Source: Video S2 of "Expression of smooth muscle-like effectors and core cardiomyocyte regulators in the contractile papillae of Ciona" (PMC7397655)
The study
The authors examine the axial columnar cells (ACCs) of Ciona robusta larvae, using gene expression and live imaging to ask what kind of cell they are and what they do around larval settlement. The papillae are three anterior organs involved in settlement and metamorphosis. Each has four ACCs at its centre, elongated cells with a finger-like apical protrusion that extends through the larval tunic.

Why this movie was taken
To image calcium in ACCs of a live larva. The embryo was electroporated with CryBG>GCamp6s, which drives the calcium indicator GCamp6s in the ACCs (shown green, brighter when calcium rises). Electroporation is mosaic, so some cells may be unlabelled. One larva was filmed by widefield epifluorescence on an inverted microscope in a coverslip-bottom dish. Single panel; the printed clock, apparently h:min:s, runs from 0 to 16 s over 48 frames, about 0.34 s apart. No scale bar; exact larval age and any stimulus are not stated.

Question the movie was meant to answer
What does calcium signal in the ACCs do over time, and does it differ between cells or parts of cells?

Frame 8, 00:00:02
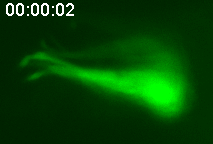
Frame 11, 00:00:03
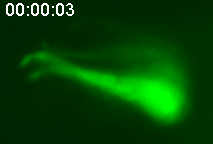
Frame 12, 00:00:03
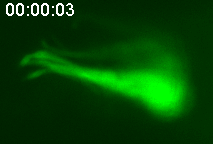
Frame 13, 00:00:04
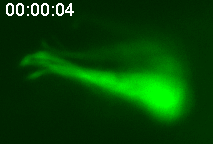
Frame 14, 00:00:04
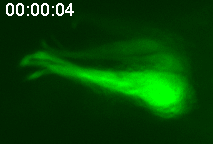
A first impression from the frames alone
One apical protrusion pulses repeatedly within seconds while its lower neighbour stays quiet. Seen: the upper protrusion brightens near 1.4, 3, 7 and 10-11 s, with a smaller rise near 9 s, and fades after each. The lower protrusion, beside it and in a similar optical setting, shows only focus changes and a slow decline. Frames 32-37 are the best control: position and focus hold while the upper protrusion declines and the lower one and the shaft barely change. Inference: calcium is controlled separately in each protrusion, and spontaneous or stimulus-driven activity varies between neighbouring ACCs. Five rises in 16 s are too few to call a rhythm.

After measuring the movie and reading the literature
One sensory finger flickers while its neighbour stays quiet
In one sea squirt larva, a single finger-like cell tip on the attachment organ brightened clearly four times in about ten seconds, in a way that suggests calcium pulses, while the tip beside it did not.

First, what could not be tested: there is no reference fluorophore, no second larva, and the cell bodies are saturated. Calcium is therefore inferred from GCaMP6s brightness, and nothing below applies beyond this larva.

The papillae of a Ciona larva carry thin apical fingers of the axial columnar cells (ACCs) that reach through the tunic. The question was whether one finger repeatedly brightens while its neighbour does not.

It does. The upper finger brightens clearly four times, at frames 5, 10, 20-22 and 32, within one to two frames each, then fades over about a second. A fifth rise at frame 27 is borderline. The same detector finds no event in the lower finger, which only drifts downward.

Focus is the main threat. Frames 30 and 32 are equally sharp, yet the upper finger gains 23% and the lower nothing. Over equally sharp frames 32-37 the upper loses 26% and the lower 1%. When each event is compared with quiet frames that have the most similar cell-body image, the upper finger is 1.36, 1.26, up to 1.22, and 1.27 times brighter, against a quiet-frame maximum of 1.13; the lower is 0.93-1.03. Not every measurement is as clean: the quiet frames were picked after seeing the trace, frame 21 matches poorly, difference images for frames 10 and 20 include focus edges, and frame 27 reaches only 1.14. Frames 5 and 32 carry most weight. Axial bending of the upper finger alone remains possible.

The first reader's event near 3 s needs splitting: the upper finger pulses at frame 10, then a separate middle process flashes at frame 12 and spills into its region. A faint third finger brightens at frames 41-46. Activity thus differs between processes.

The interpretation is only partly supported. In 4 of 5 events brightening is greatest at the outer end, but at frame 27 it is greatest in the bend. With bodies unreadable, control in each protrusion cannot be told from whole-cell events seen only where the cell is thin. Spontaneous or evoked origin is untested.

The paper reports several ACC transients in this larva and arrows two, at 3 s and 15 s 'in different cells', which I read as the middle and faint processes. Its trace pools all fingers, and my reconstruction does not align with that plot. The nearest later work opened describes touch-evoked papilla transients without resolving cells; two likely papers could not be read. The other movie has no calcium reporter.

This is a modest extension of a reported phenomenon: four clear pulses, one finger, one larva, 16 s.

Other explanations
1. Focus oscillation or vibration as the sole cause, about 6%. For: sharpness swings strongly; defocus produces dips in the lower core; frames 10 and 20 difference images include focus edges. Against: equal-sharpness frames 30/32 and 32-37, and body-image-matched comparison.
2. Axial bending of the upper finger alone, about 8%. For: bent free end, no second fluorophore. Against: lateral centroid fixed (SD 0.2 px), wide ROI, fast-up/slow-down shape. Pure z motion of this finger cannot be excluded.
3. Spill-over from another process, about 3% for the four clear pulses. It does explain the shoulder at frames 12-14; M is x0.95, 1.06, 0.94-1.10 and 1.00 at frames 5, 10, 20-22 and 32.
4. Illumination, encoding or splicing artefact, under 1%: background and neighbour constant, no duplicated frames.

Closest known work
Nearest opened: PMC7397655 (source). Same: transients in protrusions of different ACCs at different times, pooled multi-peak trace. Left as new: per-protrusion separation, showing one pulsing at least four times beside a quiet one, with a usually distal-high profile.
PMC12176390 (2025, opened at passages): GCaMP8 rise in papillae after touch with a glass rod, Gq-dependent; states the responding cells were not resolved; cites Wakai 2021 for papilla Ca2+ transients and Hoyer 2024 for a transient in a cell type other than papilla neurons.
PMC10962819 (2024, opened at passages): papilla cell types; ACCs possibly chemosensory/contractile and not neuronal; no calcium imaging in the passages seen.
Wakai 2021 (PMC7935055) could not be read. Hoyer 2024 was not found by search and is the likeliest place for per-cell ACC traces: an unchecked lead.
PMC11942550 (abstract only): stochastic calcium bursts in Xenopus multiciliated cells; a different cell type.

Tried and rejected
Whole-image registration: its shifts of up to 3.5 px come from defocus of the saturated bodies, while tips move 0.2-0.3 px; final traces are unregistered. Regression focus model: residual peaks remain at frames 5, 10, 21 and 32, but it uses the neighbour as regressor, so matched-frame tests were preferred. Narrow lower-protrusion ROI: focus-sensitive dips at frames 11, 22, 31 and 40. Applying the 12% detector to the faint process T: it also fires at frames 10, 23 and 28, so that detector is unreliable for dim processes and only T's large rise at 41-45 is kept. Tip-to-base propagation: frame 5 is tip-first by one frame, frame 27 is bend-dominant, and sampling at 0.34 s is too coarse. No rhythm claimed: intervals about 1.7, 3.7 and 3.6 s.

